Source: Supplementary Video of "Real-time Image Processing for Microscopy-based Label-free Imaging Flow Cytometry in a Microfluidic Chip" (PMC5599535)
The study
The authors build R-MOD, software that detects, tracks, crops and classifies objects flowing through a microfluidic chip, using a bright-field microscope (×10, NA 0.3), a high-speed camera and neural networks.

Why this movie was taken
It shows the software working on a test sample, most likely the mixed suspension of 7, 10 and 15 µm polystyrene beads (no living cells, although a label says "Cell count"). The flow rate is not labelled; probably 6 µL/min. The channel is 100 µm wide and 50 µm high. Left, top to bottom: grey bright-field input with image number N and outlines; predicted density map in false colour, where each spot's position and width stand for an object's centre and size; panels labelled tracking n-1 frame and n frame, with boxes, ID numbers and counts when filled. Right: scatter plot, probably one point per classified object on two reduced image-feature axes; its colours (green, blue, black) are not explained. The camera took 500 images/s (2 ms apart); the movie may skip images. No scale bar.

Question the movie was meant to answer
How well can the software detect, follow, count and sort objects of different sizes as they flow past?

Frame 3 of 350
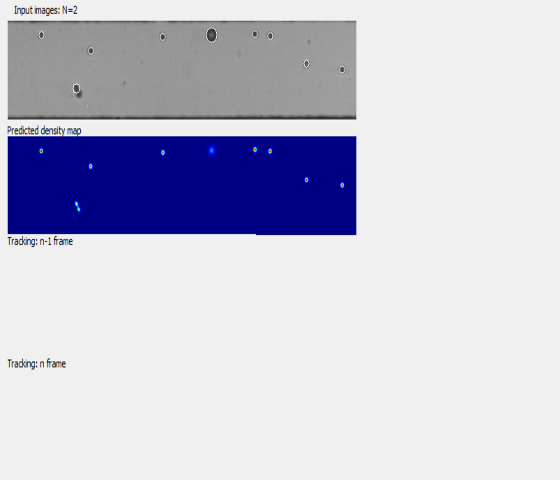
The system is a suspension of objects, most likely rigid polystyrene beads rather than cells, carried by liquid through a channel 100 µm wide. At this scale flow is normally laminar: beads keep to their streamlines, and those near the walls travel slower than those near the middle. Because polystyrene refracts light more strongly than water, the beads need no stain and appear as dark discs. In a cell sample, the same size and texture cues would have to separate cell types. The test is whether the software can find each bead, keep its identity as it moves, count it once and sort it by size.

At N=2, the beads are scattered along and across the channel, so they are not focused into a single lane. Seven small objects give compact density peaks, while one much larger bead, probably of the 15 µm class, gives a broad, weak one, as expected if each object's density sums to one. Near the opposite wall, two objects touch or overlap. The outline encloses mainly one of them, but the density map shows two joined peaks, so it may resolve pairs that outlining misses. Tracking and classification show no output yet, and direction and speed cannot be judged from one image.

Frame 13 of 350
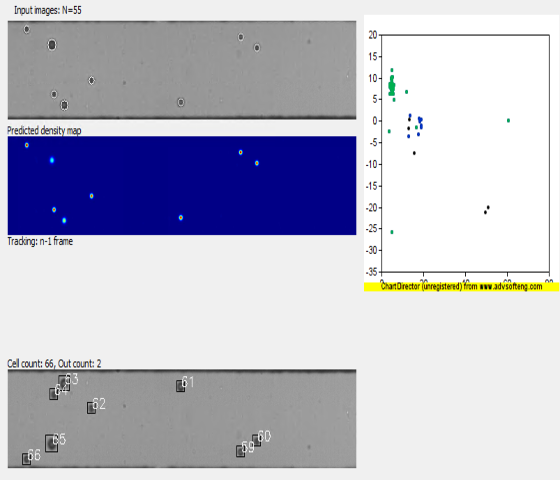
Flow carries the beads along the channel at unequal speeds, as expected for pressure-driven laminar flow. Between N=40 and N=44 (8 ms if N counts every image), bead 51 covers about 0.6 of the field. Bead 50, closer to a side wall, covers just under half, and bead 52, at an intermediate distance, about half. Bead 51 therefore gains on 50 and pulls away from 52, yet all three keep their IDs. Depth in the channel probably affects speed too, but cannot be seen here.

By N=55, 11 images later, new beads have replaced them all. The highest ID equals the count, 66, so each bead is apparently counted once, when its track starts. The out count rises and falls, so it is probably not cumulative.

Sorting is already running at N=6, as the first beads leave. Two of the earliest points vanish by N=10, so a plotted position can be provisional. One group, probably 7 µm beads, dominates by N=55. A second appears after medium-sized beads passed, suggesting 10 µm. Two distant points probably represent 15 µm beads, one plotted by N=6 after the large bead at N=2 and one by N=28 after another seen at N=22. Isolated points could be touching pairs, debris or errors.

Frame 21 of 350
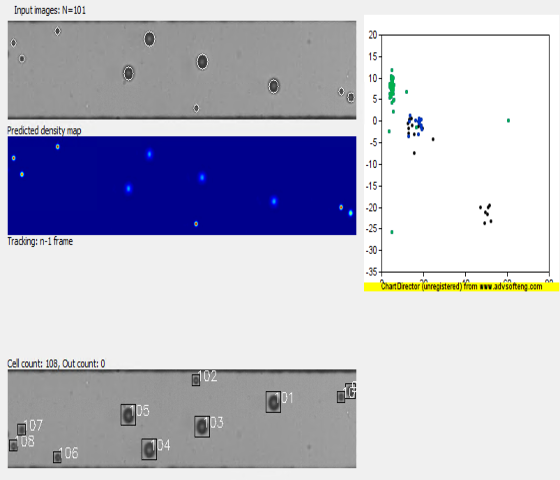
Flow keeps delivering beads at irregular intervals, as expected for randomly dispersed particles. The field thins to four small beads at N=83, then holds about ten objects at N=101. Four of them are large, probably 15 µm, and give broad, weak density peaks. The count rises by 42 in 46 images and still matches the highest ID.

From N=75 to 77, beads 78–84 all keep their IDs although the spacing between them changes. Medium bead 80 gains on small bead 79, and 84 on 82, despite similar distances from the side walls. The small beads probably travel closer to the floor or ceiling, where liquid is slower; larger beads cannot get their centres that close.

The probable 15 µm group has grown from two points to about seven, separate from the others. It gains one point by N=65, when the leading large bead of N=61 has left but the second is still in view, and more by N=75, when that one has gone too. The four now in view seem not to have been added, so points probably appear once tracks end, within a few images. The intermediate group also grew, while the two farthest isolated points gained no neighbours, suggesting rare objects or errors.

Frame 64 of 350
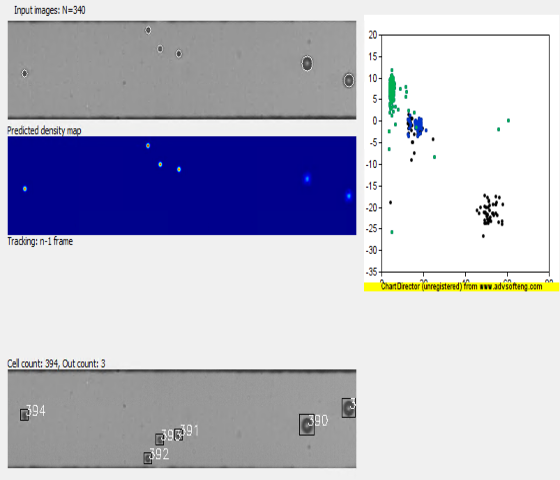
Flow keeps delivering beads in random order, about 1.2 new tracks per image: the count rises by 286 over 239 images. The number in view swings from two (N=245) to fifteen or more (N=215), with no sign of clogging. Because rigid beads of one size look alike each time, continued sampling fills the same groups: the probable 15 µm group grows from seven points to several dozen and stays compact and separate. The small and intermediate groups also hold their places, but a few points now bridge them, so sorting is probably least certain there.

Beads also cross in projection. At N=300 two objects overlap, giving two joined density peaks under one box, 340. Bead 338 was separate at N=296 on the lateral path now followed by the smeared partner, and its label is missing at N=300. The two probably met inside the field after 338 had been counted, so the overlap hides one identity without losing a count. No new distant point has appeared by N=340, so the shared crop probably fell within or near an existing group.

Both far isolated points have gained a sparse neighbour, so they may be rare recurring objects, not one-off errors.

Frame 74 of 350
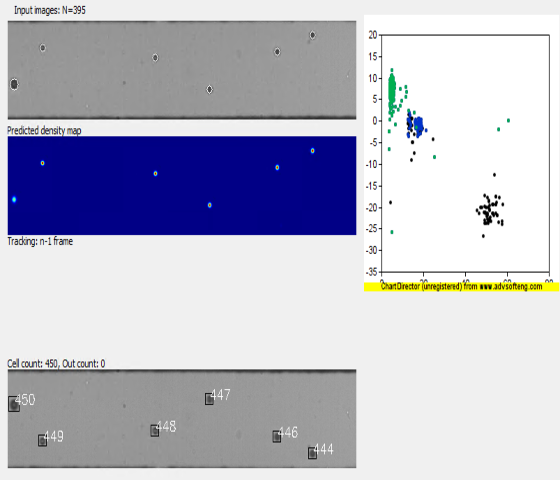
Depth in the channel now clearly sets bead speed. Between N=377 and N=381, bead 437 starts upstream of 436, draws level and edges past it, crossing about 0.7 of the field while 436 crosses just over 0.6. Bead 437 lies farther from the centreline, so side-wall drag cannot explain its lead; 436 probably travels nearer the floor or ceiling. Both IDs stay with the right beads despite the overtaking.

Such speed differences can also bring beads together. At N=351 two joined density peaks again share one visible box, 405. ID 406 is missing although 407, issued later, is still upstream, so the second bead may have been counted before they overlapped, as 338 probably was.

Delivery remains irregular, with about 12 objects at N=369 and three at N=377, and 56 new tracks in 55 images. The probable 15 µm group gains a few points, including one outlier, perhaps a bead imaged at another depth or cropped with a neighbour.

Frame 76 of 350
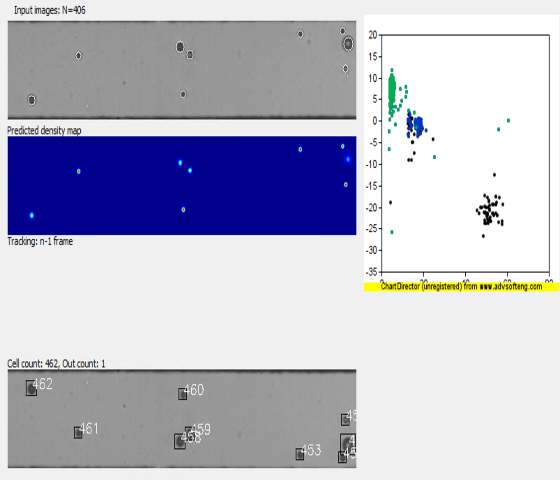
Laminar flow carries each bead at a speed set by both its lateral and depth position. From N=395 to 396, bead 447 advances about 0.19 of the field while 444, nearest a side wall, advances 0.12. The round beads look about 1.4 times taller than long, so the display is squeezed along the flow; allowing for that, these speeds are roughly 28–47 mm/s. At 6 µL/min, laminar flow in this channel should average 20 mm/s and peak near 40 mm/s, so the real flow is probably close to that or slightly faster. Medium bead 450 is closer to the midline than small bead 447 yet moves only 0.15, so it probably lies off mid-depth. Larger beads are therefore not always faster, which limits my earlier size argument.

By N=406 all these beads have gone and twelve tracks have started. Bead 453, near a side wall, is still in view, whereas 454–457 must be downstream or gone if their tracks held; they probably overtook it. Neighbours 458 and 459 keep separate peaks and IDs.

The probable 15 µm group is unchanged while one large bead is still leaving, as expected if points appear after exit. One new point beside a sparse outlier below the intermediate group may be a poorly focused or badly cropped bead.

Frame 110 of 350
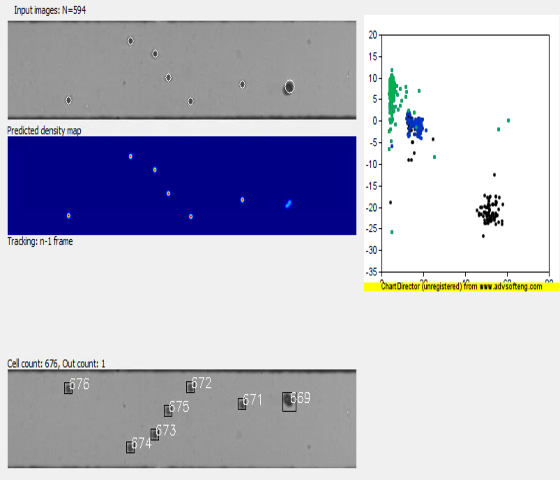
Laminar flow keeps mixing and spacing the beads irregularly, at about 1.14 new tracks per image (214 in 188). At the densest moment sampled, N=436, fifteen objects give fifteen density peaks and carry consecutive IDs 495–509, so crowding alone does not defeat detection. By N=594, bead 675 lies ahead of lower-numbered 673 and 674, which are closer to a side wall. It probably overtook them, as the velocity profile predicts.

A faster bead catches another inside the field. At N=590 two medium beads, 669 and 670, travel separately on nearly the same lateral path, 670 about a fifth of the field behind. By N=594 one composite object with two joined density peaks carries box 669, and 670 is missing. Bead 670 probably caught up at a faster depth, so the pair is a chance overlap and both beads had already been counted.

The probable 15 µm group fills in without spreading. One new point below the small-bead group carries the intermediate group's marker, perhaps a misclassification. At N=468 a single odd point far above the small-bead group stretches the axis, then is gone by N=472, so some plotted positions are provisional.

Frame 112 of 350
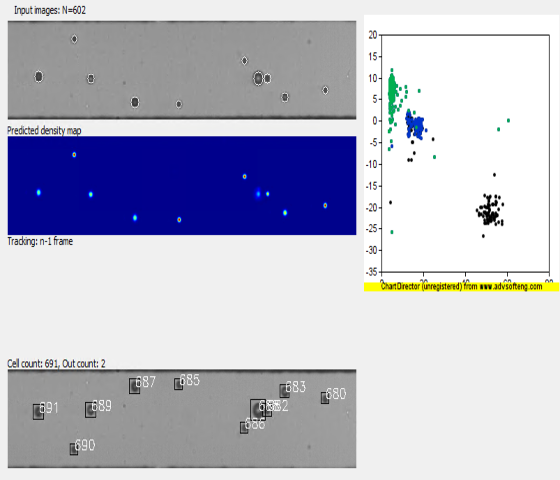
Flow speed differs strongly across the channel. Beads 686 and 687 start level around N=600, yet by N=602 bead 686, nearer the midline, has gone about twice as far as 687 beside a side wall, passing 685. Large bead 684 lies as near the midline as 686 but covers only about three-quarters of its distance, so 686 nearly catches it; 684 probably sits off mid-depth. It still gains on 682, on nearly the same lateral path, halving the gap between them. Their density peaks stay separate.

Identity fails at this close approach. All ten objects at N=602 have boxes, the nine other labels are readable and none is 688. The large bead's overlapped label no longer ends in 4 and fits 688, so it was probably renumbered as it closed on 682, and counted twice.

The plot shows no clear new point although 669 and several small beads have left. Small and medium beads mostly fall on parts of their groups that are already full, so their points are probably hidden.

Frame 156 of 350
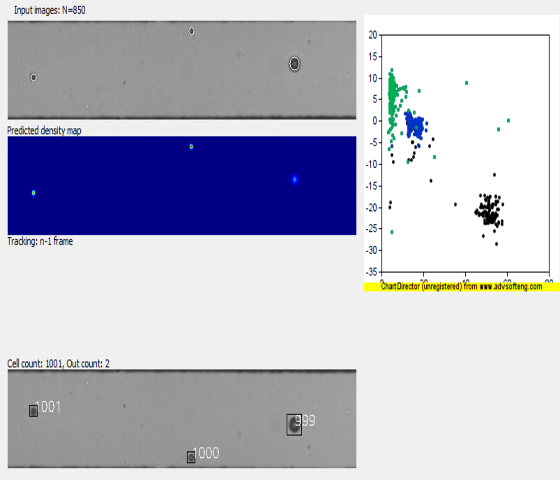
Flow keeps supplying beads at a nearly steady average, 310 new tracks in 248 images (1.25 per image), yet sixteen are in view at N=812 and only three at N=850. Independently dispersed particles would produce such swings without any change in flow.

Crowding brings beads close together, but at N=812 the near-touching pairs 943/944 and 947/948 keep separate density peaks and IDs. Bead 936, close to a side wall, is still in view just behind 941, while at least one of 937–939 is gone, consistent with slow wall flow letting later beads pass.

The three main groups stay in place, as rigid beads of fixed size should. New points arrive a few at a time, including a cluster of them between N=743 and 756, as expected when beads leave irregularly. Many are outliers: one lies far from every group, and another bridges toward the 15 µm group, so that group no longer fills in without spreading. Overlapping beads, defocus or poor crops could explain them.

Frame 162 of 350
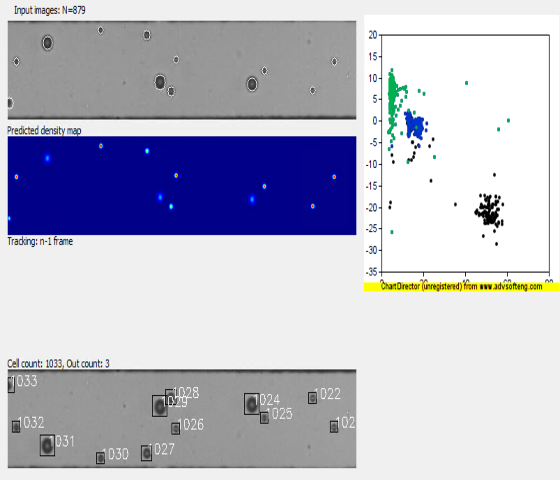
Flow swings from sparse to crowded: 12 tracks start over the 18 images to N=868, then 20 over the next 11, as random dispersion allows.

Beads pass one another without losing their IDs. Between N=872 and 876, 1018 passes 1017, which is nearer a side wall. Small bead 1020 enters and gets ahead of medium bead 1019 on nearly the same lateral path, so it probably passed above or below it at a faster depth. The pass itself is not shown, but 1019 still labels a medium bead. By N=879, 1023, near the midline, has passed 1022.

At N=879, twelve objects carry consecutive IDs 1022–1033. Touching boxes 1028 and 1029 keep separate density peaks, and 1033 is counted while still entering.

Large bead 999 and about twenty others have left, yet the plot gains just one clear point, right of the small-bead group. The 15 µm group is unchanged. Its core is now dense, so a new point from a bead of the same size would usually land on old ones and not show.

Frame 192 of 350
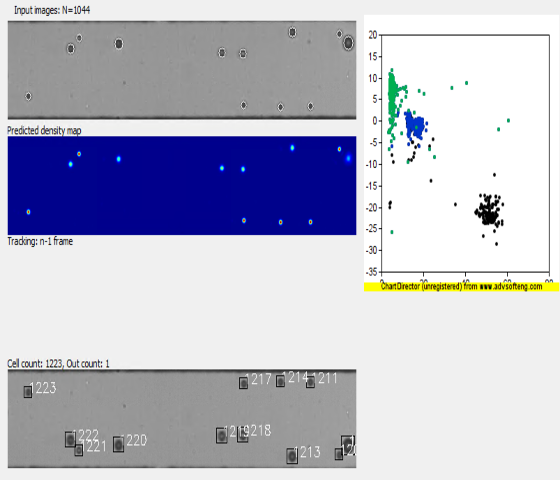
Random arrival keeps flow irregular, from three beads at N=1020 to twelve at N=1044, while the average holds at 1.15 new tracks per image (190 in 165).

Beads crossing in projection remain the weak point. At N=936, two composite objects each give two joined density peaks but carry one box, 1095 and 1097. One partner looks smeared and dark, so it probably lies at another depth. IDs 1094 and 1096 are missing, so the partners may have been numbered before overlapping, or other beads may have left. By contrast, 1166 and 1167 at N=992 nearly touch yet keep separate boxes.

Side-wall drag still reorders beads: by N=1044, small beads 1211, 1214 and 1217 trail along one wall, and at least one of 1212, 1215 and 1216 has left or lost its track.

A new isolated point appears by N=944, just after the two composites of N=936 leave, so a crop holding two overlapping beads is its likeliest source. The probable 15 µm group barely changes visibly, since most new points would land on its dense core.

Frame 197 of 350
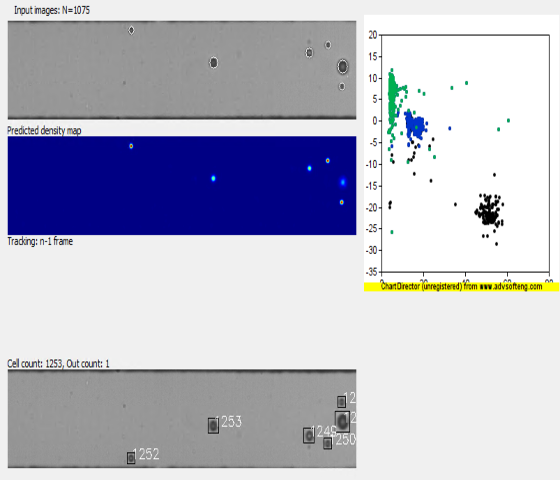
Laminar flow pulls an overlapping pair apart inside the field. At N=1054 two beads enter as joined density peaks under one box, 1230. By N=1058, about three-quarters of the field downstream, two separate peaks lie near the same lateral paths: a small bead labelled 1230 and, just behind it, a medium bead labelled 1232. A slight speed difference, probably from unequal depth, separated them, so the second bead was probably counted only after they parted. Pairs that stay overlapped could still be undercounted. ID 1231 is unseen and may be a dropped track.

Large 1248 travels about 0.16–0.20 of the field per image near the midline, while 1234 beside a side wall manages only 0.11–0.14; the tracked image sometimes lags the displayed N by about one, hence the ranges. Small bead 1250 is ahead of 1249 by N=1075. That needs nearly 0.2 of the field per image, within the range of the fastest small beads, so it probably overtook.

Arrivals average 0.97 tracks per image. The probable 15 µm group gains one edge point. A new isolated point with the intermediate group's marker appears while 1230 is still in view, so an earlier object probably produced it.

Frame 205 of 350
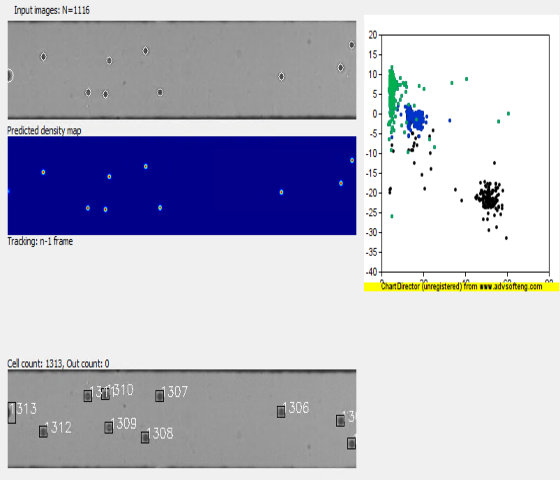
Random spacing carries the flow from nearly empty to crowded: one bead is in view at N=1098, yet 34 new tracks start over the next 18 images. Over the whole interval the average is about 1.5 per image, above the earlier rates. Because beads were streaming past before and after, the gap looks like sampling chance rather than clogging.

Side-wall drag persists. Bead 1279 beside a wall advances about 0.13 of the field per image, while 1278 nearer the midline leaves faster. At N=1107 wall bead 1296 already trails higher-numbered 1297, and by N=1112 bead 1298 has passed it as well. Near neighbours 1310 and 1311 keep separate peaks and IDs.

Sorting loses some tightness. After large beads 1276 and 1277 leave, the probable 15 µm group gains low-lying points, one near −31. New points with the same marker also bridge toward the intermediate group. Rigid beads should not vary this much, so defocus, overlap or poor crops are likelier. The groups only appear to shift because the axis was extended.

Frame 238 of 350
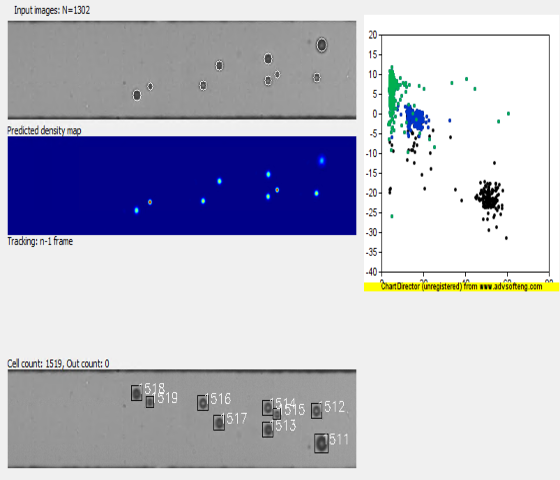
Random arrival now shows in the bead mix as well as the spacing. The sampled images at N=1181, 1207 and 1240 hold only small beads, yet at N=1254 three large beads are in view together, and at N=1302 one large and six medium beads accompany just two small ones. Chance grouping could explain this; uneven mixing or settling upstream is possible but untested here. Average delivery holds at about 1.1 new tracks per image (206 in 186).

The laminar profile accounts for the order of the last cluster. Beads 1515, 1517 and 1519 lie nearer the midline and are ahead of their lower-numbered neighbours, so they probably overtook them, while 1513 and 1514, about equally far from the midline on opposite sides, travel level. All nine objects have separate density peaks and consecutive IDs 1511–1519, so mixed sizes do not confuse tracking here.

The probable 15 µm group barely grows visibly although around ten large beads pass, among them 1328, 1334 and 1357; their points probably fall on the filled core. Its earlier loosening does not continue. Two new isolated points remain ambiguous: overlaps, defocus or poor crops.

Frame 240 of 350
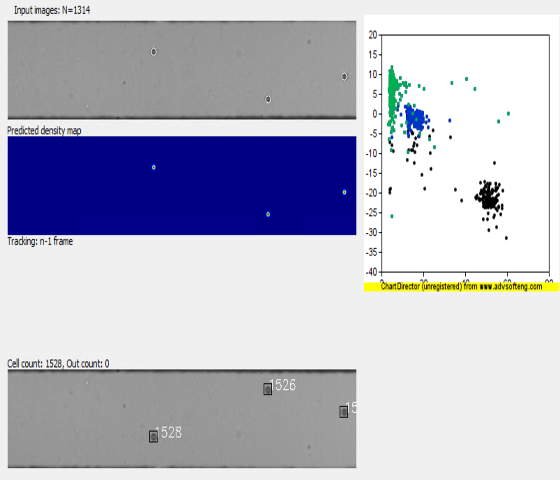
Laminar flow clears the mixed cluster and brings a sparser stretch: nine tracks start in 12 images, and three small beads remain at N=1314. Between the views labelled N=1310 and 1314, small bead 1526 keeps a steady path about a fifth of the channel width from a side wall and advances about 0.74 of the field.

The bead now leaving near the midline is probably 1527, although its label is cut off. Its lateral path does not match 1525's, and nothing seen at N=1310 fits it, so it apparently crossed nearly the whole field in that time, four or five images, and overtook 1526. That makes it at least 1.3 times faster, about what a parabolic-like profile in a channel this shape would give.

No clear new point appears on the plot although two large beads, 1511 and 1523, have gone. Their points probably lie hidden in the dense 15 µm core.

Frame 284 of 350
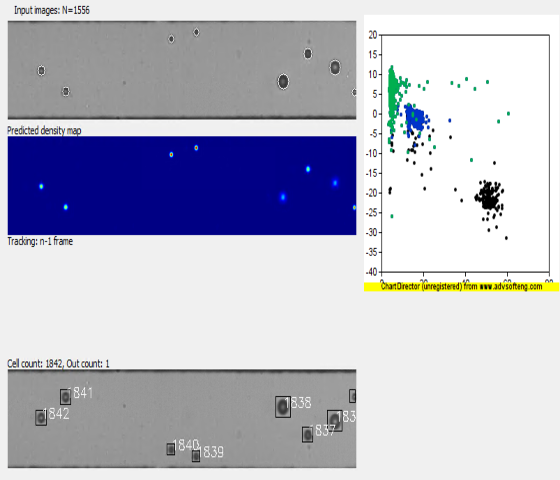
The suspension now arrives slightly faster than average, with 314 new tracks in 242 images (1.3 per image), and large beads keep arriving. Sixteen objects are in view at N=1433, yet small and medium neighbours keep separate density peaks.

Side-wall drag still reorders beads. At N=1394, bead 1615 beside a wall trails 1617. At N=1433, 1662 and 1663 near a wall remain in view while 1664 is absent, probably having overtaken them.

Overlap costs a count at N=1347–1351. A large bead enters with a small one overlapping its leading side, under a single box, 1573. Four images later the faster large bead has drawn ahead, and both it and a small bead on the partner's path read 1573. They probably share one ID, so the count loses one. At N=1475, large bead 1739 has an uneven density spot, perhaps from a small bead overlapping it.

At least nine large beads have left, yet the probable 15 µm group gains little visibly; its dense core could hide points. Three new isolated points carry the small group's marker but lie far from it. Small beads cropped with larger neighbours are one possible source. At N=1479 another odd point above the small-bead group briefly stretches the axis and is gone by N=1483, so it was provisional.

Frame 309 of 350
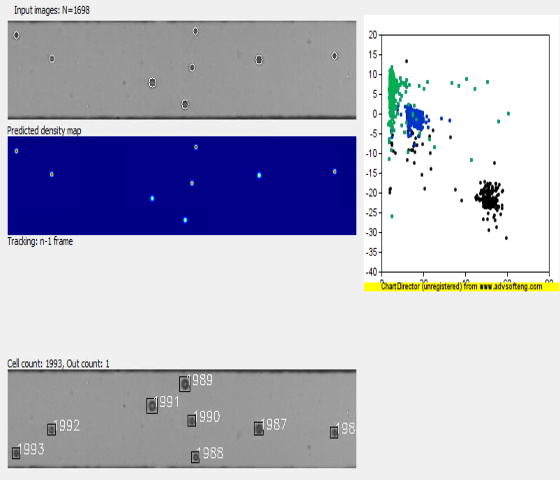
Laminar flow still lets depth override lateral position. Around ID 1928, the input has already refreshed while the density map still shows an earlier image, so the two panels capture two moments. Between them, medium bead 1921 moves about 0.21 of the field, but large 1920, almost on the midline, moves only 0.15. Bead 1920 therefore probably lies off mid-depth, which would explain how higher-numbered 1921 got ahead.

At N=1671 a pair near a wall gives two joined density peaks but one box, 1964. IDs 1962, 1963 and 1965 belong to other visible beads, and the pair has only just entered, so one partner is probably still uncounted. Unless they separate downstream, as 1230 and 1232 did, this is another undercount.

Delivery averages 1.06 tracks per image. At least six large beads have passed, yet the probable 15 µm group gains just one clear edge point. A point with its marker appears above the small-bead group, far from its own, probably a misclassified or badly cropped object.

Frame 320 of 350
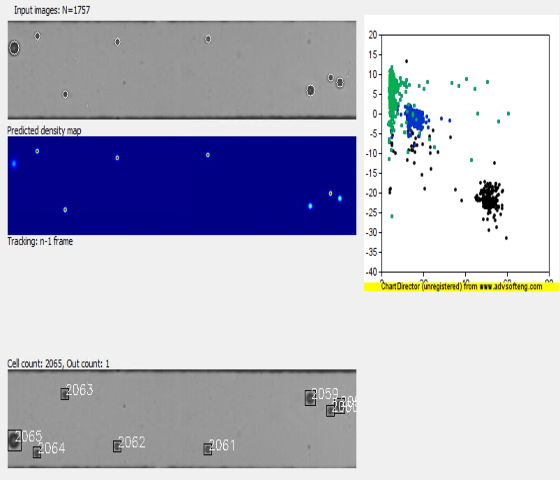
The suspension delivers another swing from sparse to crowded: three beads are in view at N=1707, sixteen at N=1718 and three again at N=1743. The average stays at about 1.2 new tracks per image (72 in 59), so random spacing still explains the swings better than a change in flow.

In the crowd, all sixteen beads have their own density peak and box. Touching beads 2027 and 2028 also stay separate at N=1725. Bead 2002 is missing while 2001 and 2003, the latter beside a wall, are still in view, so it probably overtook them. Likewise, 2025, nearer the midline, is ahead of 2019.

At least five large beads leave, yet the probable 15 µm group gains only one or two visible edge points. A new point with the small group's marker lies far from that group, joining a sparse scatter. The source is probably a recurring kind of imperfect crop: large 2004 and its smaller neighbour 2006 travel close enough to contaminate one another's crops, though nothing links them to this point.

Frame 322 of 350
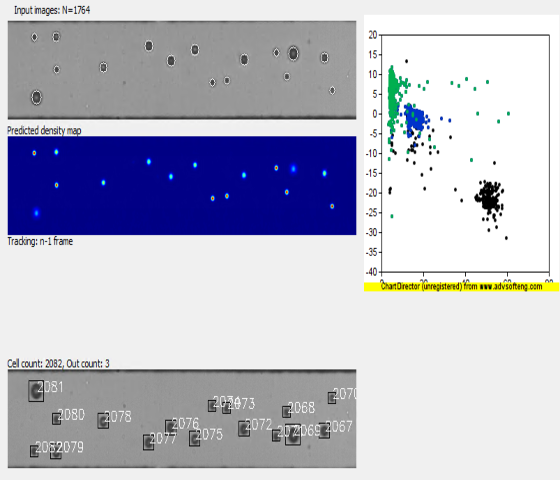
The suspension delivers a dense burst, 17 new tracks in seven images (about 2.4 per image, twice the usual average), with several medium beads among them. A cluster this brief still fits random spacing.

Depth clearly overrides lateral position here. Small bead 2070 starts behind 2068, 2069 and 2067, then passes all three inside the field, covering about 0.73 of its length while 2068 covers 0.52 and large 2069 covers 0.57. Yet 2070 lies farthest from the midline and 2068 nearest, so 2070 probably rides near mid-depth and 2068 nearer the floor or ceiling. I compare distances only, because around N=1761 the tracked image probably lags the displayed N.

Each bead keeps its lateral path, as laminar flow predicts, so the IDs survive this overtaking. At N=1764, sixteen objects have separate density peaks and apparently consecutive IDs 2067–2082. The probable 15 µm group gains at most one point at its lower edge, although large 2065 has left.

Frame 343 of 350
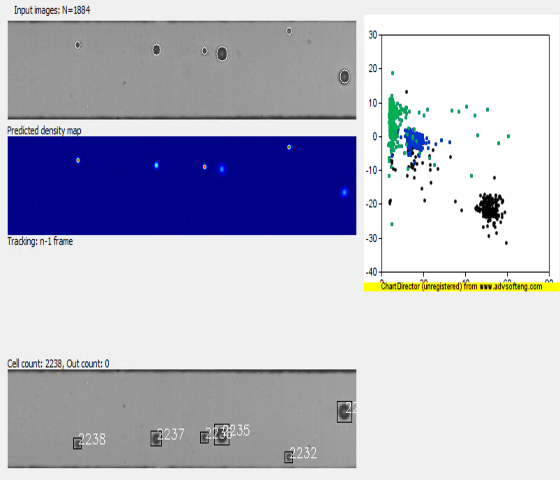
Depth still sets bead speed alongside lateral position. Around N=1783 the input has refreshed ahead of the density map. Between those two moments small bead 2114 moves about 0.20 of the field, but 2115, on nearly the same lateral path, and large 2108 and 2112 near the midline move only about 0.15, so those three probably lie off mid-depth. At N=1846, small 2197 on the midline is ahead of 2193–2196 and has probably overtaken them.

Overlap delays counting but need not defeat it. At N=1806 a pair just entering beside a wall gives two joined peaks under one box, 2146, and IDs 2138–2145 are all on other beads. By N=1810 box 2146 holds a single medium bead, and small bead 2148 follows on the partner's lateral path at wall speed. The slower partner was therefore probably counted once they parted. At N=1866 another pair with joined peaks carries one box, 2220, with 2221 missing. Large 2216 and small 2217, nearly touching, keep separate peaks and boxes.

Delivery averages 1.3 tracks per image. The probable 15 µm group gains a few edge points. A new point with the small group's marker, near 19, stretches the axis, so the groups only look compressed; poor cropping or focus could explain it.

